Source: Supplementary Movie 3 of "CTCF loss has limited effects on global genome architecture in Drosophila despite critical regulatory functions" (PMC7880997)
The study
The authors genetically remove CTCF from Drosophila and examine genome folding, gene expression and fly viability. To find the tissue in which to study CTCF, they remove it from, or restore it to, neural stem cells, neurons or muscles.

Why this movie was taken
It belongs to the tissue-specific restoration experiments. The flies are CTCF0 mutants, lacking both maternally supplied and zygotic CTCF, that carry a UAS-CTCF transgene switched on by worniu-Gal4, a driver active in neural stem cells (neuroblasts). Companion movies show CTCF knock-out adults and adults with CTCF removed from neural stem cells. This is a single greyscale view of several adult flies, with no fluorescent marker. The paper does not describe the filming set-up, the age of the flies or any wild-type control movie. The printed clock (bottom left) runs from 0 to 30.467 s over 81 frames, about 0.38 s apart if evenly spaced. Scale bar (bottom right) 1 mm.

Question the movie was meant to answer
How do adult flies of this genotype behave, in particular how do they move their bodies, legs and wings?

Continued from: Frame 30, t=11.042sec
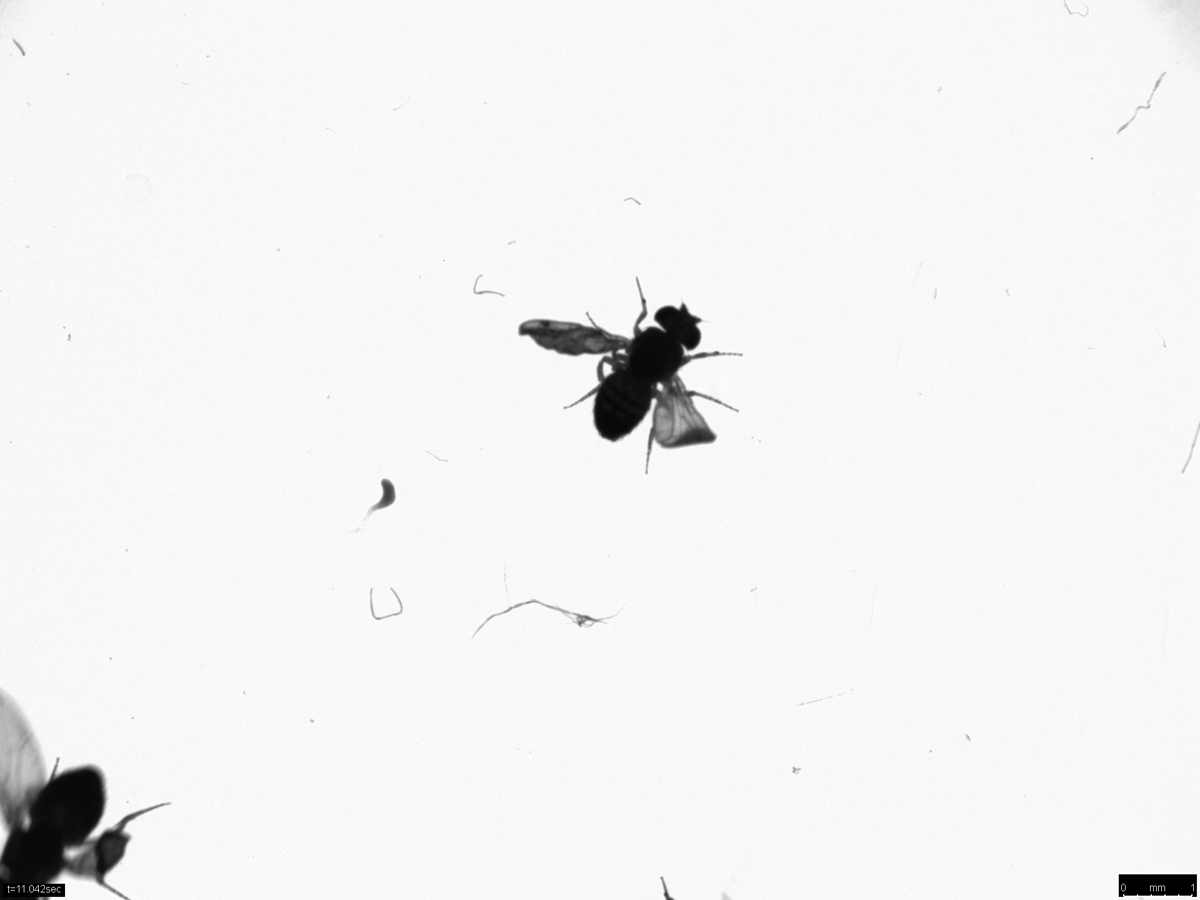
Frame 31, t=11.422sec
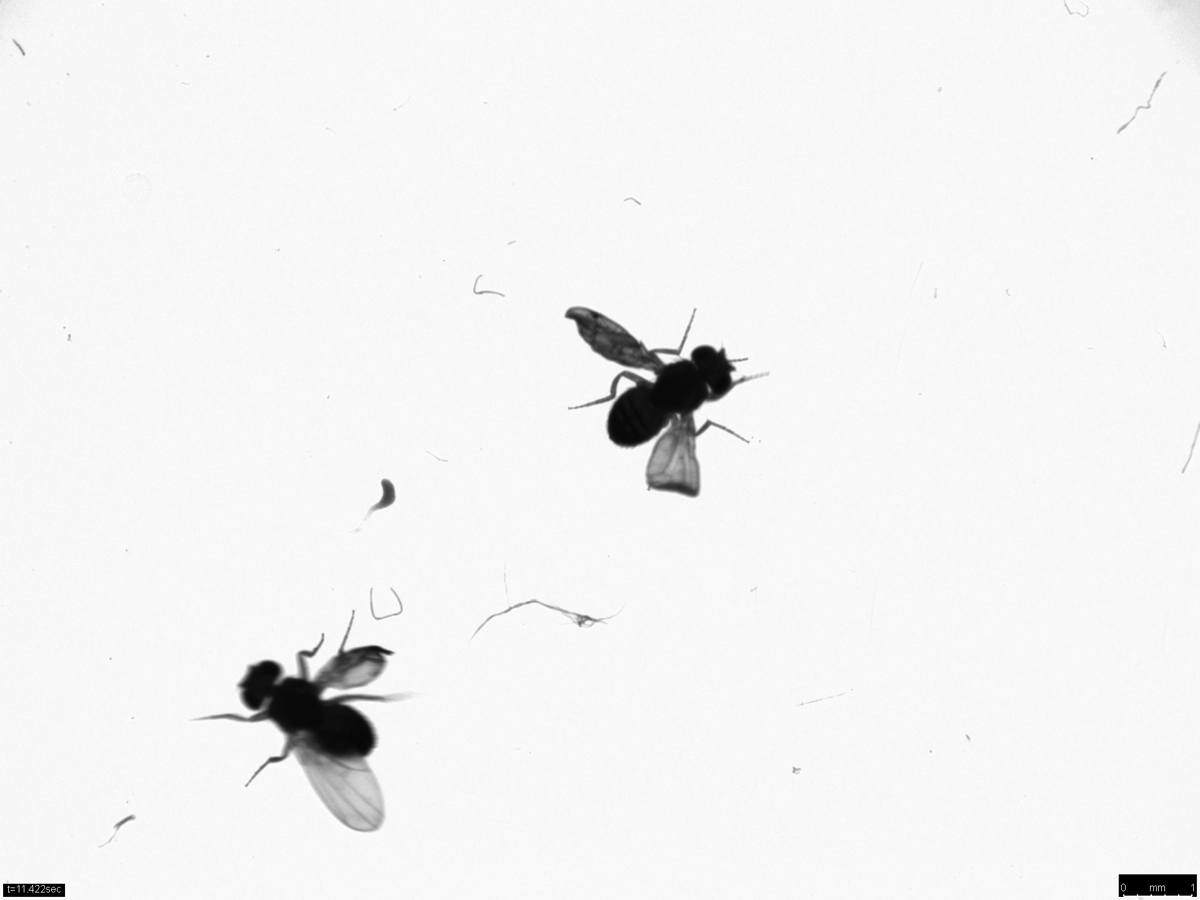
The central fly switches from curved forward walking to a sidestep, so its leg circuits can redirect thrust sideways between steps. It shifts about 0.5 mm toward its bent-tip wing and rotates roughly 20° that way, partly undoing its last turn. Ventral nerve cord circuits probably pull with the leading legs and push with the opposite ones. Both wings keep nearly the same angles to the body.

The other runner is gone, and a second fly has probably replaced it. This one carries its flat and folded wings on opposite sides and faces away from where the first had been. Legs visible at the edge behind it suggest it ran in along its heading, about 6 mm at 16 mm/s, still moving one smeared hind leg. A flat wing paired with a folded one therefore does not by itself identify an individual.

If they are two animals, the side-to-side swap favours local folding or damage over one fixed defect. The newcomer's flat wing sits only about 25° from its abdomen, supporting partial wing retraction.

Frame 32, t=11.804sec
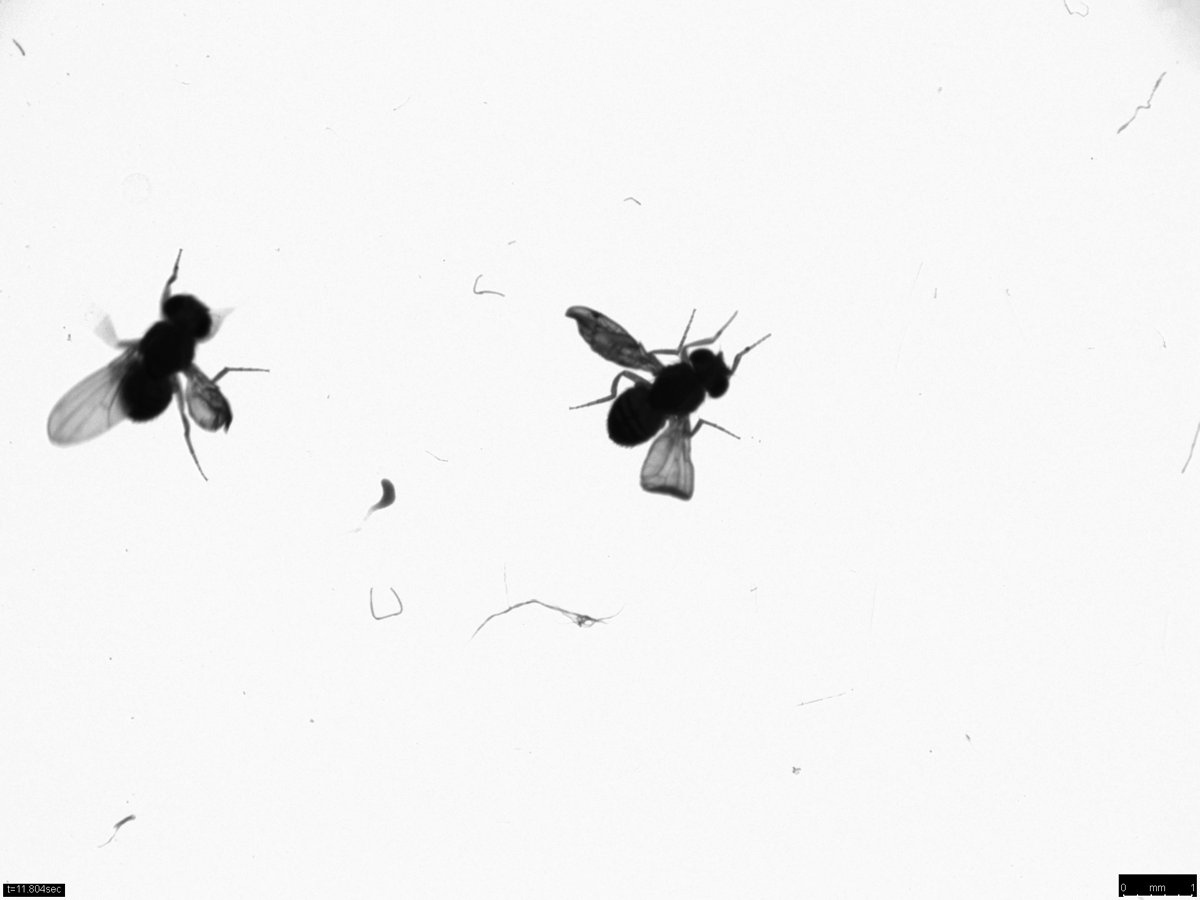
The second fly runs in a tight arc while the central fly holds its body still, so each nervous system is issuing its own locomotor command. The runner, with its flat wing still on the left and bent wing on the right, shifts about 5.7 mm and turns right by roughly 90°. Its displacement points midway between its old and new headings, which fits a continuous curved run (about 15 mm/s) better than a hop.

Its right foreleg and apparently its left middle leg are smeared in mid-swing, while the left foreleg and right middle leg are sharp. Those pairs move together in the normal alternating tripod, so ventral nerve cord coordination is probably at least partly intact, though one snapshot cannot establish a rhythm. Its flat wing stays about 20° from the abdomen throughout.

The central fly keeps its thorax, middle and visible hind legs in place but repositions its forelegs, now both extended forward. It can therefore move selected legs while the others support it, perhaps probing or between grooming strokes.

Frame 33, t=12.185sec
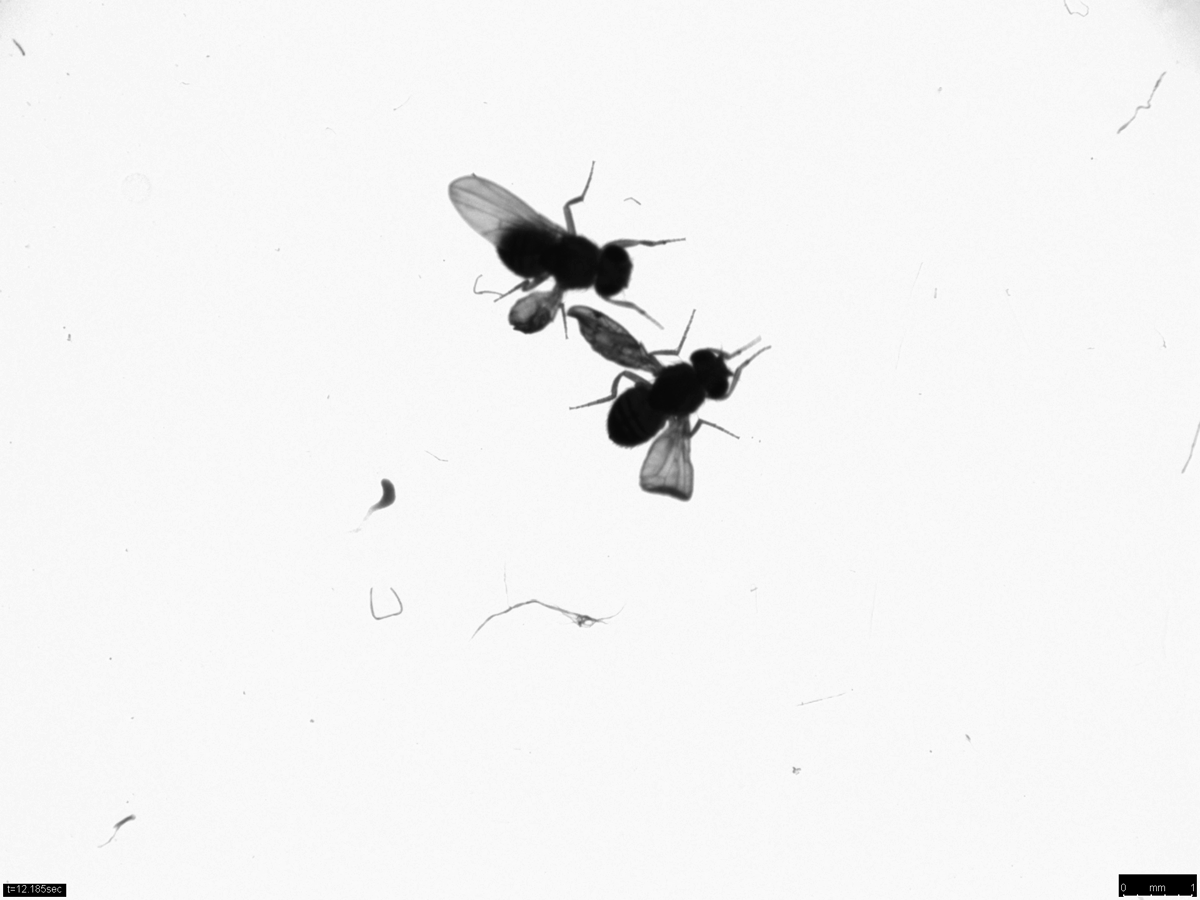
The second fly keeps turning the same way and runs up alongside the central fly, so a right-turn command to its leg circuits has probably lasted across two intervals. It travels about 6 mm (16 mm/s) and rotates right by roughly 75°. Its path again lies between its old and new headings, which supports a curved run over a hop. All its visible legs are now sharp, so it has probably slowed or stopped beside the other fly, though they could simply all be between swings. Its flat wing stays close to the abdomen, as before.

The runner's right middle leg comes to lie beside the tip of the central fly's crumpled wing, possibly touching it, yet that fly does not step away and its wing is not displaced. Instead, its left foreleg moves in beside the right one while the middle and hind legs stay planted. This favours foreleg rubbing, part of grooming, over probing, but no repeated stroke is resolved.

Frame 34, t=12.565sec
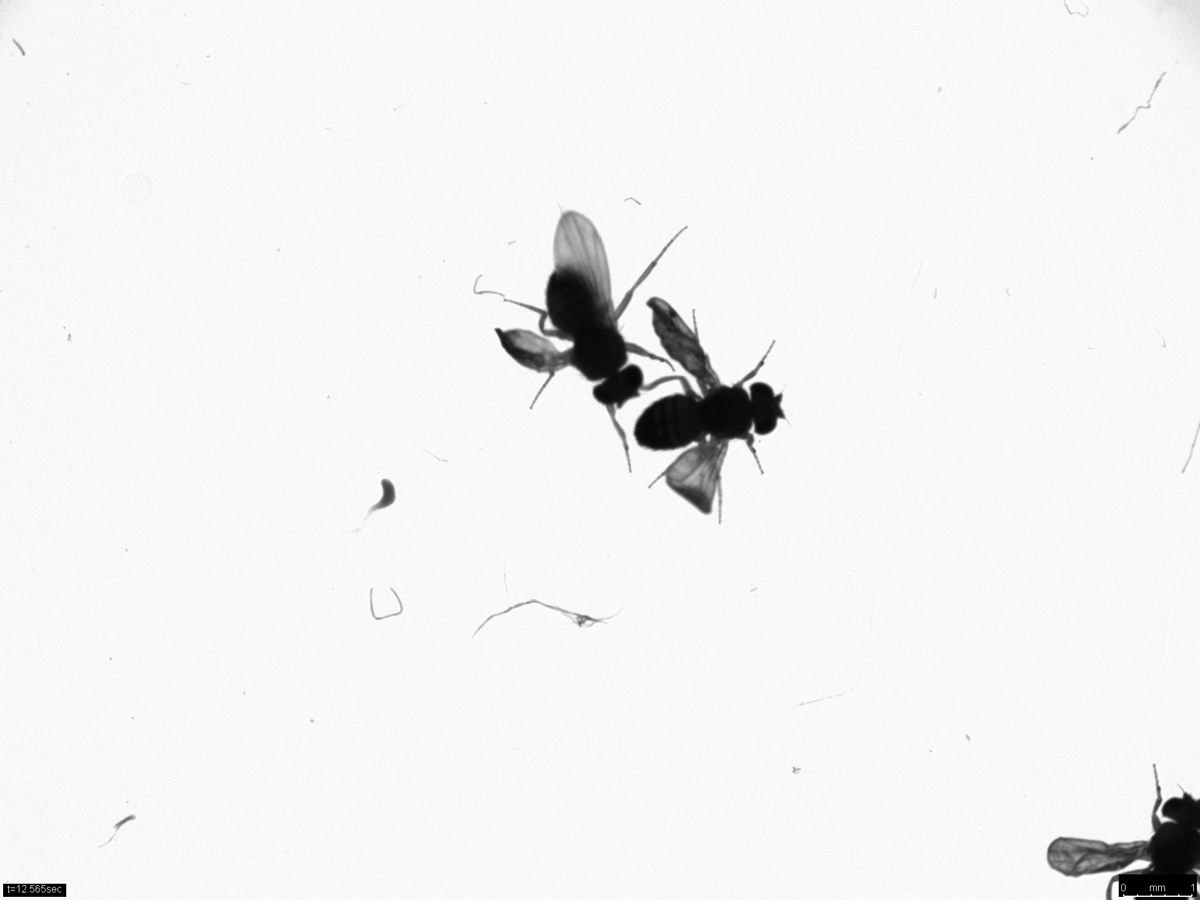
The second fly slows from running to pivoting, extending the right-turn command into a third interval. Its thorax moves only about 1.2 mm (3 mm/s) while the body rotates right by roughly 50°. Its right hind foot stays almost where it was as the other legs reposition, so the leg circuits are probably holding the inside hind leg in stance while the outer legs swing the body around it.

The central fly leaves its foreleg-together posture, parting its forelegs as it steps about 0.6 mm forward and right, away from the pivoting fly, and turns right about 20°. Its left hind leg now reaches back to the other's head, apparently touching it, so contact may have driven a small withdrawal, possibly with a hind-leg fend. My note that it did not step away therefore covers only the first moments; which fly moved first is unresolved.

Its wings keep their angles to the body, again uncoupled from leg output. A third fly, with its visible wing held straight out, enters about 9 mm away, too far to be involved.

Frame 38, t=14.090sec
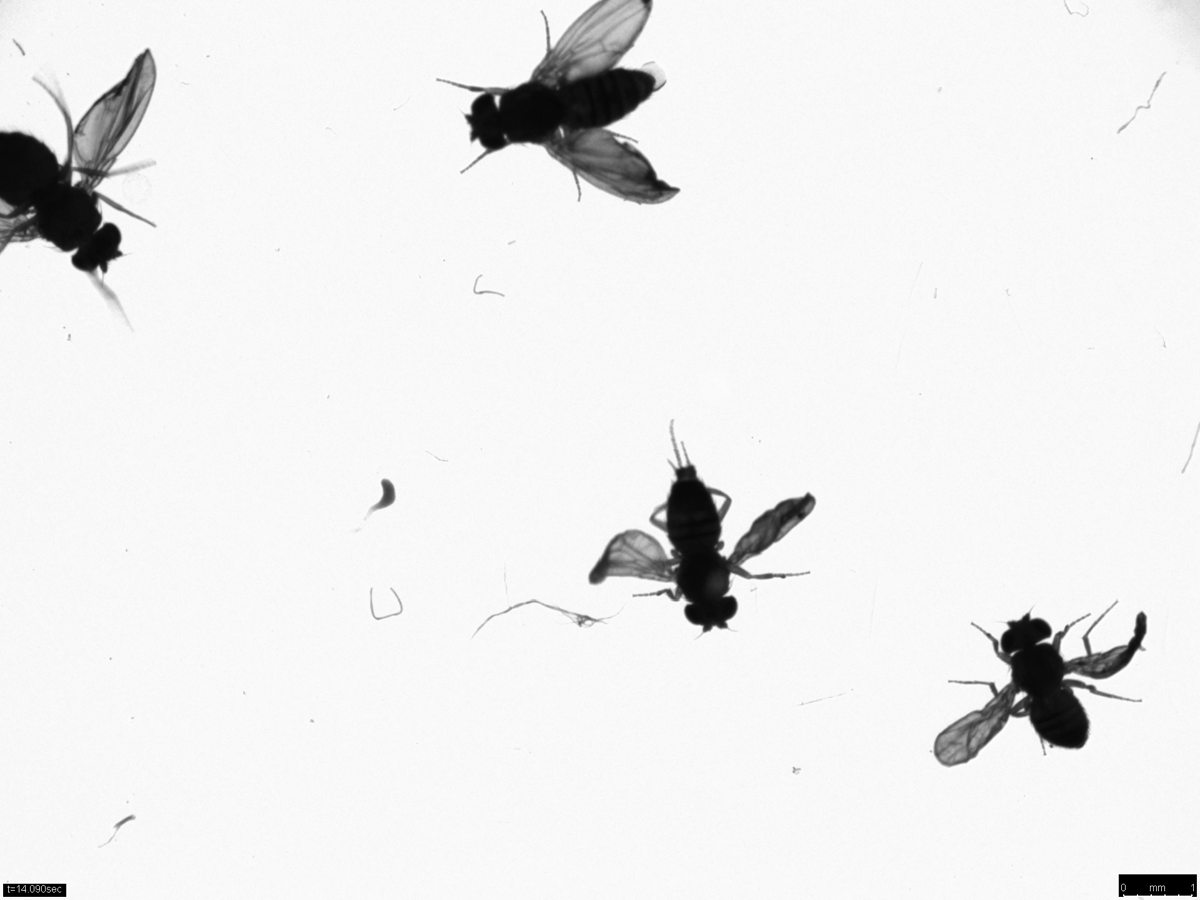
The central fly changes from walking to what is probably grooming, so its ventral nerve cord can reassign hind legs from support to tending the abdomen. After the second fly sprints away (about 14 mm/s), it turns right about 25°, stands, then walks 1.5 mm while turning another 55°. It ends with both hind legs folded alongside the abdomen and their feet drawn together behind its tip. The abdomen looks longer, with a narrow end, perhaps extended terminal segments or the protruding genitalia described in CTCF mutant males (PMC6116963), though body tilt could contribute. Rubbing strokes are not resolved.

A broad-winged fly runs about 5 mm in 0.38 s, then nearly stops, holding both wings only 30-35° from the abdomen. Two-sided partial retraction is therefore possible in some flies. A translucent bulge at its abdomen tip may be a droplet of excreta, which would suggest working hindgut muscle, but everted tissue is possible.

A fly arriving near the edge has smeared legs, suggesting active leg swings; no wing beating is resolved.

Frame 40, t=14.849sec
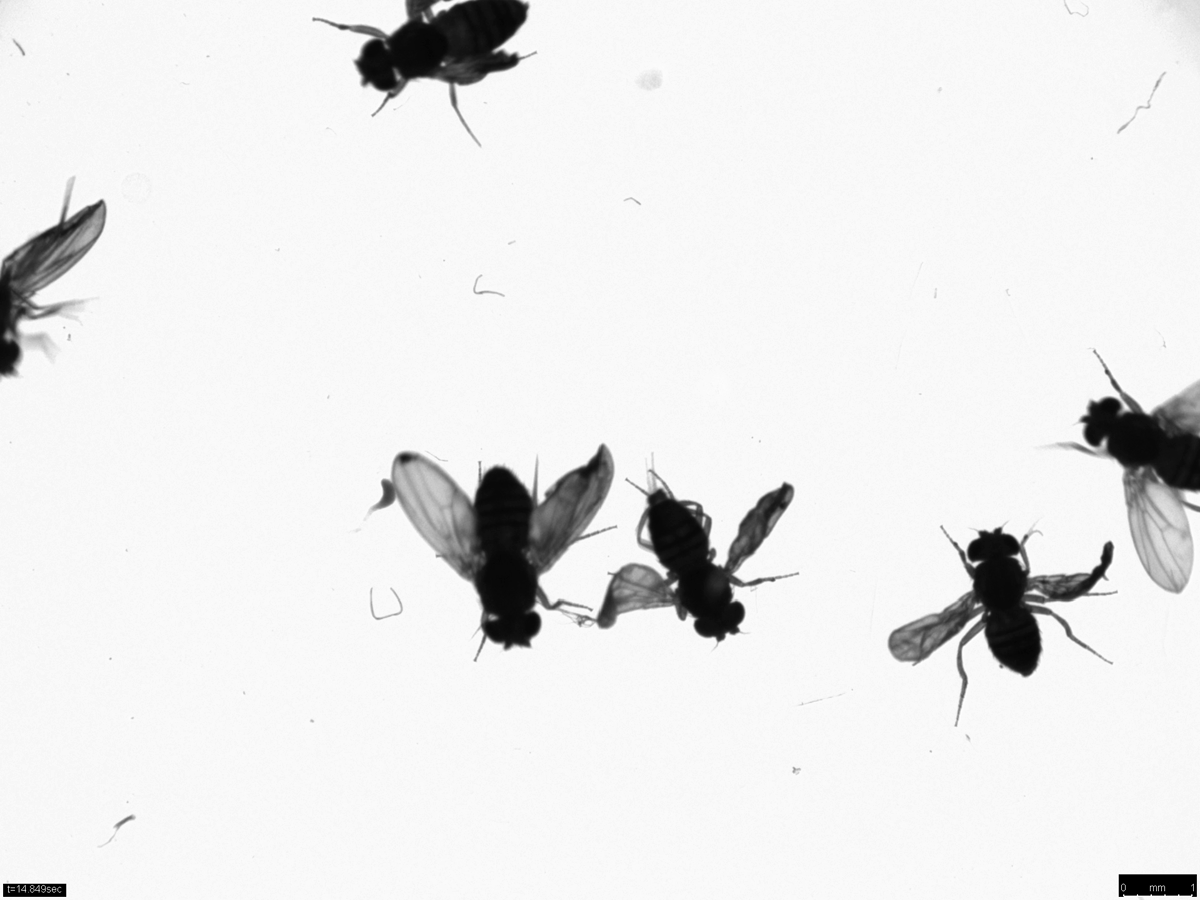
The broad-winged fly appears to have just excreted, so its hindgut muscle can probably contract although it is expected to lack CTCF. As the fly turns away, a faint round spot remains where its abdomen tip had been and the tip loses its bulge. This settles my earlier uncertainty in favour of a droplet over everted tissue. The fly turns left about 75° within 0.38 s, then runs nearly straight for 4.2 mm (11 mm/s) to the central fly's side, its wings staying 30-35° from the abdomen.

Its left foreleg ends by the central fly's bent wing, possibly touching it, without an obvious withdrawal. The central fly keeps its thorax nearly in place while its abdomen shifts sideways and its hind feet move from together to crossed and spread around the tip, one of them smeared. These repeated movements strengthen the case for grooming, which needs hind-leg circuits to work while the other legs provide support, though stroke rhythm is unresolved.

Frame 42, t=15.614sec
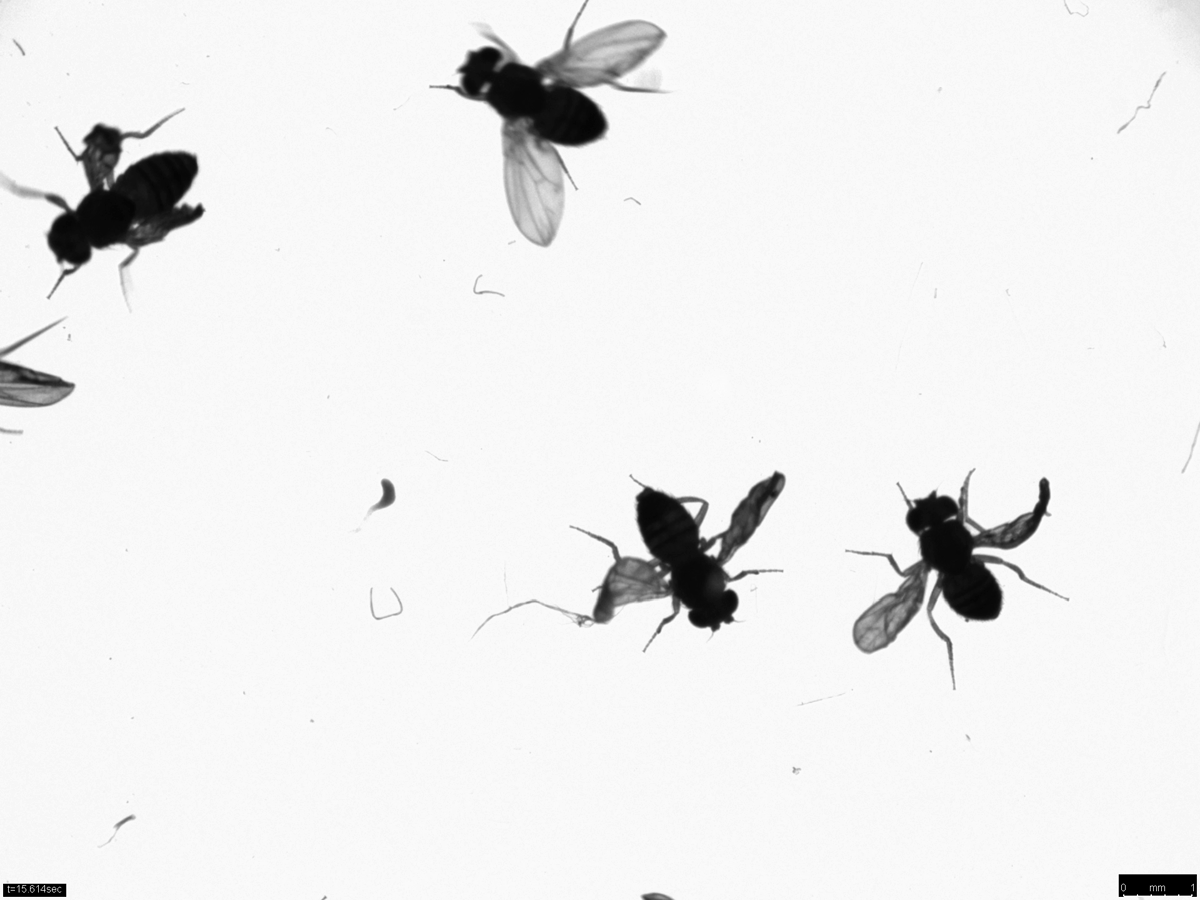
Flies with very different wings all drive their legs effectively, so walking here does not depend on how well the wings expanded. A fly with two flat wings runs nearly straight, head first, for about 4 mm and then 5 mm (11 and 14 mm/s). Several of its legs are smeared while its wing veins stay sharp, and both wings remain about 50° from the abdomen, which argues against wing beating during this run. A fly with two crumpled wings, one lying back beside the abdomen, walks at 6-7 mm/s.

The broad-winged neighbour runs off along its heading at about 16 mm/s. A strand of debris remains where its foreleg seemed to meet the central fly's bent wing, so my suggestion of contact there is weakened.

The central fly rocks back about 0.3 mm, then forward, and spreads a leg outward while one hind leg stays flexed by the abdomen; grooming is probably winding down. The curled-wing fly steps slowly, briefly stretching its right foreleg forward, perhaps reaching after the passing runner.

